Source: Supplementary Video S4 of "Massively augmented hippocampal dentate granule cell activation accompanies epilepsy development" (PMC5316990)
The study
The authors trigger status epilepticus (SE) in male C57BL/6 mice with pilocarpine, stop it after 40 min with diazepam, and at several later times cut hippocampal-entorhinal slices to test how dentate granule cells respond to stimulation of their input, the perforant path.

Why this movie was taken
It is one of five matching movies (control, 3–7 days, 14 days, 2–3 months, 6 months post-SE). By file order and caption number this is the 2–3 month slice. Cells are bulk-loaded with the calcium dye Oregon Green BAPTA-1 (grey, brighter when calcium rises; the authors use somatic rises as a readout of action potentials). Single-panel swept-field confocal view, 40x lens, 256 x 256 pixels. The perforant path is stimulated at 400 µA, 10 pulses at 1 Hz; a white circle at bottom right marks each pulse. Playback is stated to be real time; the methods give 55 frames/s, but this file's exact frame interval is unsure. No clock or scale bar; layers are not labelled.

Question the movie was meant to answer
Which granule cells, and how many, change in calcium signal when the perforant path is stimulated at this time after SE?

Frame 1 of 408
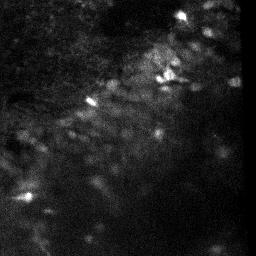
The slice holds a stretch of dentate gyrus, where granule cells pack their somata into a curved layer and receive entorhinal input through perforant path synapses on their dendrites. Those glutamatergic synapses depolarise the cells, but in healthy tissue a very negative resting potential and strong feedforward and feedback inhibition from GABAergic interneurons keep most of them from firing, so the dentate acts as a sparse gate to CA3. In other work, SE kills hilar neurons, alters inhibition and drives mossy fibres to sprout back onto granule cells. The ten-pulse train will test how well the gate holds months later: a granule cell that spikes admits calcium through voltage-gated channels, and Oregon Green BAPTA-1 in its soma should brighten.

At this moment the tissue is at baseline, with no pulse marker showing. The diagonal band of dim, crowded somata is probably the granule cell layer, with scattered cells on either side. A few somata, some with short processes, already shine strongly, but one frame cannot separate high resting calcium from heavy dye uptake; some may be injured cells, interneurons or glia. Spiking can be judged only from each cell's change against this baseline.

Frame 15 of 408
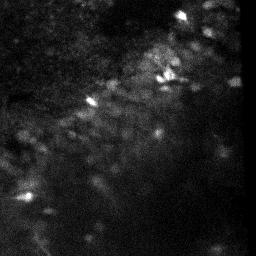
The granule cells stay quiet. No pulse marker appears, and no soma in the crowded band or outside it changes its Oregon Green BAPTA-1 signal by more than the frame-to-frame flicker. Without perforant path drive, the network shows no spontaneous synchronous discharge here, although the window is probably only a fraction of a second, far too short to rule out occasional firing.

The strongly shining somata also hold steady, so they are not in the middle of a visible calcium transient. That fits heavy dye uptake or a sustained high resting calcium, and still does not separate the two. A single spike usually gives only a small change with this dye, since the indicator binds calcium tightly and is already partly saturated at rest, so an isolated spike in a dim cell could be lost in the noise. This stretch therefore serves as the baseline against which the first stimulus response can be judged.

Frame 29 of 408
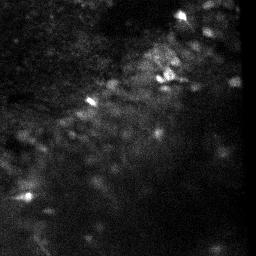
The granule cells remain at rest. No pulse marker appears, and neither the crowded somata of the band nor the scattered cells on its flanks show a calcium rise that outlasts the flicker between neighbouring frames. The Oregon Green BAPTA-1 signal between the somata is also flat, so there is no sign of a synchronous wave of activity passing through the layer.

This longer quiet stretch modestly strengthens the earlier reading: after a burst of spikes, somatic calcium usually takes hundreds of milliseconds or more to be pumped out and buffered, so a sizeable burst would probably have left a visible tail across several of these frames. Whatever rewiring this slice carries, it is not producing visible network-wide discharge while the perforant path is unstimulated. That says nothing yet about the gate itself, which only synaptic drive can test.

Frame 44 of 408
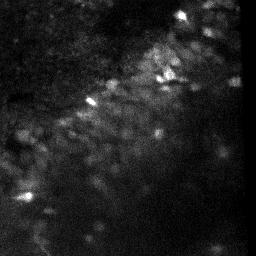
The granule cells now respond to the first perforant path pulse. The pulse marker shows at frame 41, and by frame 43 the band has brightened by about 18%, in the dense cluster and down to its far end. Of 97 somata that can be traced in the layer, about 72 rise by more than 5%. They held steady before the pulse, so evoked calcium entry is the likely cause, probably through voltage-gated channels opened by spikes.

The response is selective. The strongest shining somata, several moderately loaded ones and the tissue on the sparsely stained side of the band barely change, which argues against a shift in illumination. Most scattered cells on the opposite flank also stay flat, although a few small ones there and the haze around them do rise. In the matching control movie the same drive lifts only about 6 of 122 traced somata past 5%, so recruitment here is far broader, as a weakened gate would predict. Glow from neighbours and out-of-focus dendrites inflates my count: only about a third of the somata stand clearly above their surround.

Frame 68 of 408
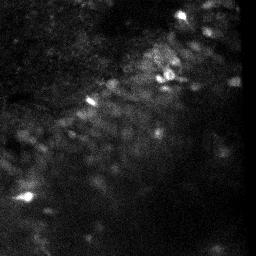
The granule cells are now clearing the calcium that the first pulse let in. No new marker appears, and the responding somata lose half of their rise in about seven frames and nearly all of it by frame 68. Membrane pumps, Na⁺/Ca²⁺ exchange and uptake into the endoplasmic reticulum probably remove the calcium, while the dye, acting as an added buffer, stretches the decay beyond the spiking itself. The haze over the dark flank falls faster, by half in about three frames, as thin axons, terminals or dendrites would with their large surface for their volume.

No group of granule cells brightens late, so one volley does not set off a visible second wave. Any sprouted mossy fibre re-excitation does not sustain firing here, although a few extra spikes could hide within the decay.

One strongly shining soma at the far end of the band behaves differently. It climbs by about 20% until frame 60 and stays high, together with its process. That is far too slow for a spike transient. A glial cell, which ester-loaded dyes such as Fluo-4 favour and whose calcium rises are slow [PMC11727817], or an injured neuron could do this, and one coincidence does not show that the pulse caused it.

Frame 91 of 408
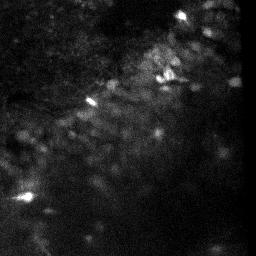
The granule cells respond a second time and then clear the calcium again. The pulse marker shows at frame 69, and by frames 70–71 the band has risen by about 17%, almost as much as after the first pulse; by frame 91 nearly all of that has faded. The two markers lie 28 frames apart, so at 1 Hz the file runs near 28 frames per second.

The renewed rise involves largely the same cells: about 85% of the somata that responded to the first pulse respond again, and very few new ones join. Perforant path drive therefore re-recruits a fixed subset rather than passing activity to a new region. One second later, neither feedback inhibition nor synaptic depression has closed the gate, although the average rise per cell is slightly smaller.

The signal again falls without a visible late wave, so recurrent excitation does not visibly prolong activity here. Most of the brightest somata remain unchanged. The slow one at the far end stays at its raised level and shows no clear step at this pulse, which supports a process separate from granule cell spiking. Its plateau is partly clipped in the image, so a small step there could be hidden.

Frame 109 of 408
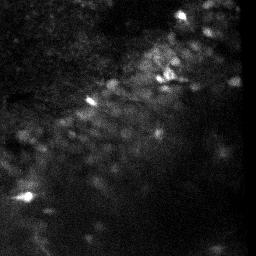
The granule cells respond clearly to a third perforant path pulse. The pulse marker shows from frame 96, and by frame 98 the band has risen by about 15%, in the dense cluster and along to the far end, then falls to about a fifth of that by frame 109. Nearly nine in ten of the somata that answered the first volley answer this one, so the recruited set remains much the same.

The rise is about 15% smaller than after the first two pulses. A little synaptic depression at perforant path terminals, or inhibition that outlasts each volley, could trim the number of spikes per cell; a brief peak falling between frames could account for part of it. The change is modest, and the gate clearly stays open to input at this rate.

Most of the brightest somata hold steady, and the slow one at the far end remains at its raised plateau. No late wave spreads through the layer, so repeated drive has not visibly tipped the network into self-sustained firing.

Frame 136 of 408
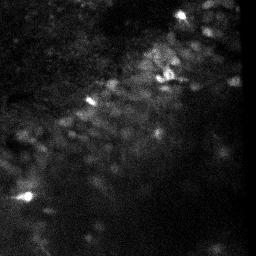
The granule cells finish clearing the calcium from the third volley and then respond strongly to a fourth. The pulse marker shows at frame 124, the band rises by about 16% within a frame or two, and most of that has gone by frame 136. The response is again broad, from the dense cluster to the far end, and involves largely the same somata.

Single cells do not all follow the average. One soma on the outer edge of the band now gives its largest rise so far, about 34% against 21–29% before, and one in the dense cluster reaches about 22% after 12–15%. More spikes in those cells, or earlier calcium adding to the new entry, would explain it. Synaptic depression therefore does not dominate every cell: facilitation, dendritic summation or a local fall in inhibition may outweigh it in some.

No late discharge follows, so recurrent excitation is not visibly building up across the train.

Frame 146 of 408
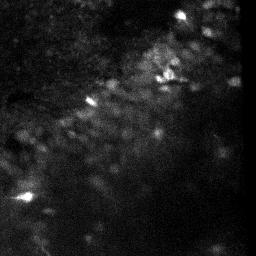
The granule cells sit between volleys, clearing the last of the calcium from the fourth. No pulse marker shows and, at the spacing so far, the next pulse is not due until about frame 151. The band fades by another 2–3% over these ten frames and comes close to its level before that pulse, which fits the tail of the same extrusion and uptake that followed each earlier response.

No soma brightens on its own and nothing spreads through the layer, so four strong volleys have not left these cells visibly firing between pulses. Each volley thus produces one time-locked response and then quiet. Sprouted mossy fibres, if present, could still add subthreshold excitation or single spikes that this dye would miss. The slow bright soma at the far end remains raised.

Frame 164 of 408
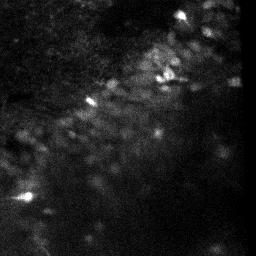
The granule cells receive their fifth perforant path volley and answer broadly again. The pulse marker shows at frame 151, the band rises by about 16% by frame 152, and only about a seventh of that remains at frame 164. The response still spans the dense cluster and the band to its far end, and no soma responds now that had stayed silent at the first pulse.

A volley every second therefore keeps recruiting the same large set of granule cells, with responses only a little below the first. Any depression of glutamate release or build-up of inhibition at 1 Hz is too mild to shut the gate. Which cells join is stable, and that points to lasting differences between them, such as synaptic strength, excitability, inhibition or dye loading, rather than chance.

Most scattered flank cells and the brightest somata stay flat. No delayed wave follows, so five volleys have not built up visible recurrent discharge.

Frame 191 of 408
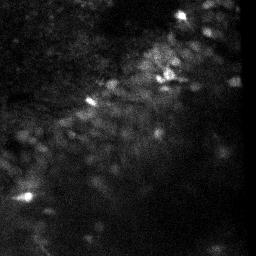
The granule cells finish settling after the fifth volley and then respond to a sixth. The pulse marker shows at frame 178 and the band rises by about 15% by frame 180, the smallest response so far but still broad and far above the baseline noise; most of it has faded by frame 191.

One soma near the far end of the band, which rose by 14–22% at each earlier pulse, now rises by only about 5% while other cells along the band respond as before. That cell probably fired fewer spikes or none, and the small remainder may be glow from its surroundings. A missed response in one cell among many is what variable synaptic release or local inhibition would give, and it suggests that part of the signal truly belongs to single somata rather than to shared haze.

The slow bright soma at the far end has started to sink from its plateau, after roughly four seconds. No late discharge follows in the layer, so repeated drive is still not visibly building into recurrent firing.

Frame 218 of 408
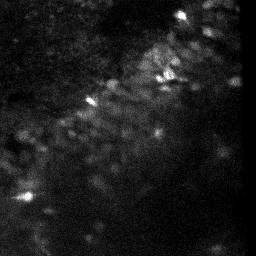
The granule cells receive a seventh perforant path volley and answer broadly. The pulse marker shows at frame 205, the band rises by about 16% by frame 207, and most of that has been cleared by frame 218. Nearly nine in ten of the cells that answered the first pulse take part.

The soma near the far end that almost failed at the sixth pulse responds fully again, with a rise of about 19%. Its lapse was therefore a single missed or smaller discharge, not damage or loss of dye. This kind of trial-to-trial variation fits a cell close to its firing threshold, where a small change in transmitter release or inhibition decides whether it spikes.

Most scattered flank cells and the brightest somata stay flat, and the slow bright soma keeps sinking. No rise appears between the pulses, so the network still follows the input one volley at a time.

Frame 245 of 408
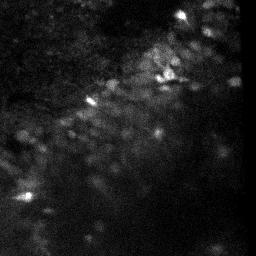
The granule cells settle after the volley near frame 205 and then respond to an eighth. The pulse marker shows at frame 233, the band rises by about 17% by frame 234, nearly as much as at the first two pulses, and most of that has faded by frame 245. The same stretch of layer takes part, from the dense cluster to the far end.

The response size thus wavers around a steady level rather than running down. Mild depression after the first two pulses followed by a plateau would fit, with release, inhibition and spike count in balance at 1 Hz. Some of the wavering may come from the camera catching the brief peak at slightly different moments.

One cell in the dense cluster that gave about 20% through the middle of the train now gives about 9%, so individual cells drift even while the population holds. No delayed wave suggests recurrent firing.

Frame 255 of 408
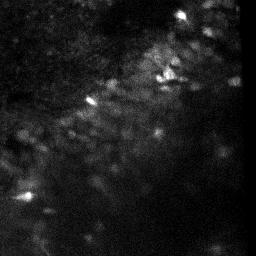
The granule cells stay quiet between volleys and clear what remains of the eighth response. No pulse marker appears, and the band fades by about 2% to near its level before that pulse. No cell or group discharges on its own, so any sprouted mossy fibre excitation is not producing visible firing without a stimulus, although single spikes in dim cells could be missed.

The slow bright soma at the far end has returned to about its level before the train, so its rise and fall together lasted some seven to eight seconds and spanned eight volleys without tracking them. Such a single long event is more like glial calcium signalling, or a neuron struggling to control its calcium, than synaptically driven spiking. At the spacing of about 27 frames the next volley is due near frame 260.

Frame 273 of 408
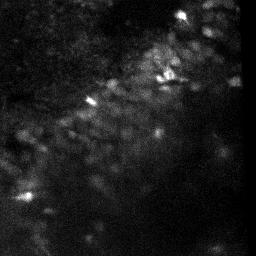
The granule cells receive a ninth perforant path volley and respond broadly. The pulse marker shows at frame 260, the band rises by about 15% by frame 262, and roughly a quarter of that remains at frame 273. The rise covers the dense cluster and the band to its far end, and more than eight in ten of the cells that answered the first pulse answer this one.

The gate has therefore passed nine volleys in a row to largely the same cells. In wild-type slices granule cells are normally only sparsely activated by this pathway, and perforant path recruitment falls when parvalbumin interneurons are driven [PMC8920506], so weak inhibition is one candidate for the persistent response; stronger synapses or more excitable granule cells are others, and this movie cannot separate them.

Most scattered flank cells and the brightest somata stay flat. No late wave spreads, so the repeated drive still does not visibly trigger recurrent discharge.

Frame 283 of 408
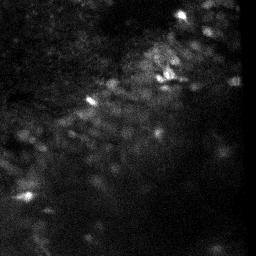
The granule cells sit in the tail of the ninth response, with no new discharge. No pulse marker appears, and the band fades steadily by about 2% to its level before that pulse, as after each earlier volley. The speed of clearance has hardly changed across the train, so the extrusion and uptake machinery is not visibly tiring.

No soma brightens late, and the scattered flank cells and strongly shining somata show no event. Up to 20 frames or so after the volley, then, any recurrent mossy fibre excitation is not driving visible delayed firing, though isolated spikes in dim cells could still be missed.

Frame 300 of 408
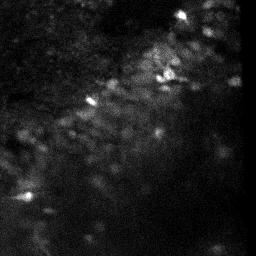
The granule cells respond to a tenth perforant path volley much as they did to the earlier ones. The pulse marker shows at frame 286, the band rises by about 16% by frame 289, and about a quarter of that remains at frame 300. With a tenth marker, the planned train of ten pulses is complete; the spacing of 26–28 frames matches 1 Hz at about 27 frames per second.

Across the train the population response starts near 18%, stays there for two pulses and then holds at 15–17%. About half of the 97 traced somata (48) rose by more than 5% at every pulse, and only 13 never did. That is dependable, time-locked recruitment with mild depression, not a gate that recloses under repeated drive. Glow from neighbours still inflates the count. Most of the brightest somata stay flat, as before.

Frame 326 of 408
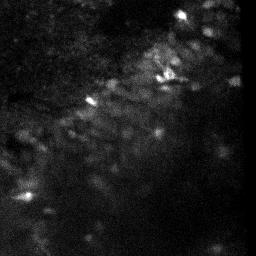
The granule cells settle after the last perforant path volley, and nothing re-excites them. From frame 301 to 326 the band fades by about 3–4%, and the strongly responding somata fall below the level they had reached between pulses. The second-long gaps were therefore probably too short for calcium to clear fully, so each volley rode on a small residue, though slow dye bleaching adds to the fall.

An eleventh pulse would have fallen near frame 313; no marker shows and no rise follows, as expected once ten pulses have been given.

This is the first stretch that tests what the network does after the drive stops. No soma brightens late, and no wave crosses the layer, so ten strong volleys have not left a visible afterdischarge, as vigorous mossy fibre re-excitation might. Isolated spikes could still be missed. Most strongly shining somata and scattered flank cells remain steady.

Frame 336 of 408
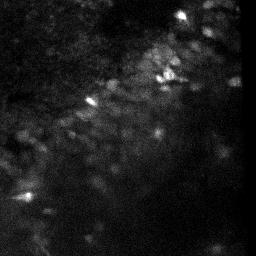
The granule cells remain at rest after the train. No pulse marker appears, and no soma or patch of the layer brightens. The strongly responding somata still fade by about 1–2% over these ten frames while the band as a whole has nearly levelled off, so the last of the residual calcium is probably leaving the most active cells.

Frame 336 is 50 frames past the last marker, or nearly 2 s. The lack of visible afterdischarge therefore now extends somewhat further: if sprouted mossy fibres re-excite these cells, they are not driving synchronous firing once perforant path input stops. Sparse single spikes could still be missed. Most of the strongly shining somata stay bright without the drive, which again fits heavy dye loading or high resting calcium rather than evoked activity.

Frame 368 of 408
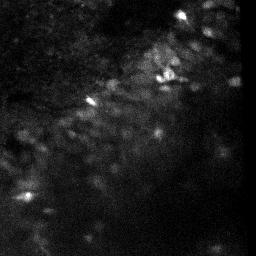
The granule cells stay at rest, and no event stands out between frames 336 and 368. The strongly responding somata level off by about frame 350, so the residual calcium from the train has probably been cleared some two seconds after the last volley; the slight drift of the whole layer that continues is most likely dye bleaching.

No marker shows in this stretch, in keeping with a finished ten-pulse train. The cells are now about 80 frames, close to 3 s, past the last marker without a visible synchronous discharge. Whatever lets each volley recruit so many cells, it has not left the network firing on its own. Broad recruitment and self-sustained firing are thus separate properties here, although sparse single spikes or subthreshold mossy fibre excitation would escape this dye.

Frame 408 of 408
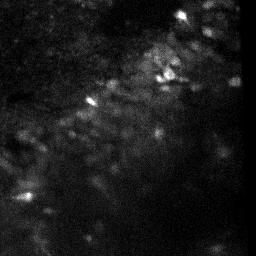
The granule cells end the recording at rest. Through frame 408 the dense cluster, the dim somata along the band and the haze between them show no rise, and no marker appears. The quiet now extends 122 frames past the last marker, over 4 s, so the train left no visible afterdischarge.

Across the movie, each of the ten perforant path pulses recruited largely the same broad set of granule cells along the band, with a population rise of about 18% at first and 15–17% later. The gate therefore passed every volley, with only mild depression. In the matching control movie only a few per cent of traced somata responded to each pulse, so this slice is far more permissive, although one slice per condition cannot prove an effect of SE.

Most of the brightest somata and scattered flank cells did not follow the pulses. A few deep flank cells did, and one bright soma at the far end had a single slow calcium rise of its own. Glow from neighbours keeps the exact number of responders uncertain.

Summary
Granule cells receive entorhinal input through perforant path synapses, and inhibition and a negative resting potential normally keep most of them silent. A spike admits calcium, which Oregon Green BAPTA-1 reports in the soma. Before stimulation (frames 1–40) the cells showed no synchronous activity. Ten pulses follow, at frames 41, 69, 96, 124, 151, 178, 205, 233, 260 and 286. If they came at 1 Hz, the file runs at about 27 frames per second.

Every volley drove a broad, time-locked calcium rise along the band, peaking within about 0.1 s. The band rose by about 18% and 17% at the first two pulses and by 15–17% at the rest. Responding somata lost half of their rise in about a quarter of a second, and the haze on the dark flank fell faster. After the last pulse (about 10.5 s) residual calcium drained over some 2 s, and the cells stayed quiet for over 4 s, without visible afterdischarge.

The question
The movie shows that perforant path stimulation raises calcium in most of the granule cells that can be traced, in the dense cluster and along the band to its far end, at all ten pulses. Of 97 traced somata, 60–72 rose by more than 5% at any one pulse, 48 at every pulse and 13 at none. Largely the same cells responded each time. Most of the brightest somata and scattered flank cells stayed flat, though a few deep flank cells followed the pulses.

The count is an upper estimate, because out-of-focus glow spreads between neighbours: only about 31 somata stood clearly above their surround at eight or more pulses. Measured the same way, the control movie gave 2–6 of 122 somata per pulse and the 14-day movie 2–9 of 94, whereas the 3–7 day and 6 month movies gave about a quarter to two fifths. Recruitment at 2–3 months is thus much broader than in that control slice, but one slice per time point, with different loading and focus, cannot establish the size of the effect.

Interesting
First, recruitment stayed broad through the train, with only a mild drop after the second pulse, so neither synaptic depression nor inhibition closed the gate at 1 Hz. Single cells still varied: one near the far end nearly failed at the sixth pulse and recovered at the seventh. I am sure of the repeated response and unsure of its cause. Patch recordings with imaging, with and without GABA receptor blockers, would separate weak inhibition from stronger synapses or more excitable cells.

Second, no late wave or afterdischarge was visible, even after ten strong volleys. Broad recruitment therefore did not become self-sustained firing. Sprouted mossy fibres, if present, may stay subthreshold or be held by inhibition; sprouting varies widely between animals [PMC5943493]. I am fairly sure for large synchronous events, not for sparse spikes. Blocking inhibition while recording granule cells, then staining for ZnT3, would test it.

Third, most of the brightest somata did not respond, but one at the far end rose by about 20% between frames 41 and 60, stayed high until about frame 150 and was back by about frame 255, without following the pulses. It may be a glial cell, as slow calcium rises are typical of glia in dye-loaded slices [PMC11727817], or an injured neuron; whether the first pulse triggered it is unknown. The flat ones may be saturated with dye, injured, or interneurons or glia. Repeated trains, a lower-affinity dye, viability staining, and PROX1, GAD67 and GFAP labelling would test this.

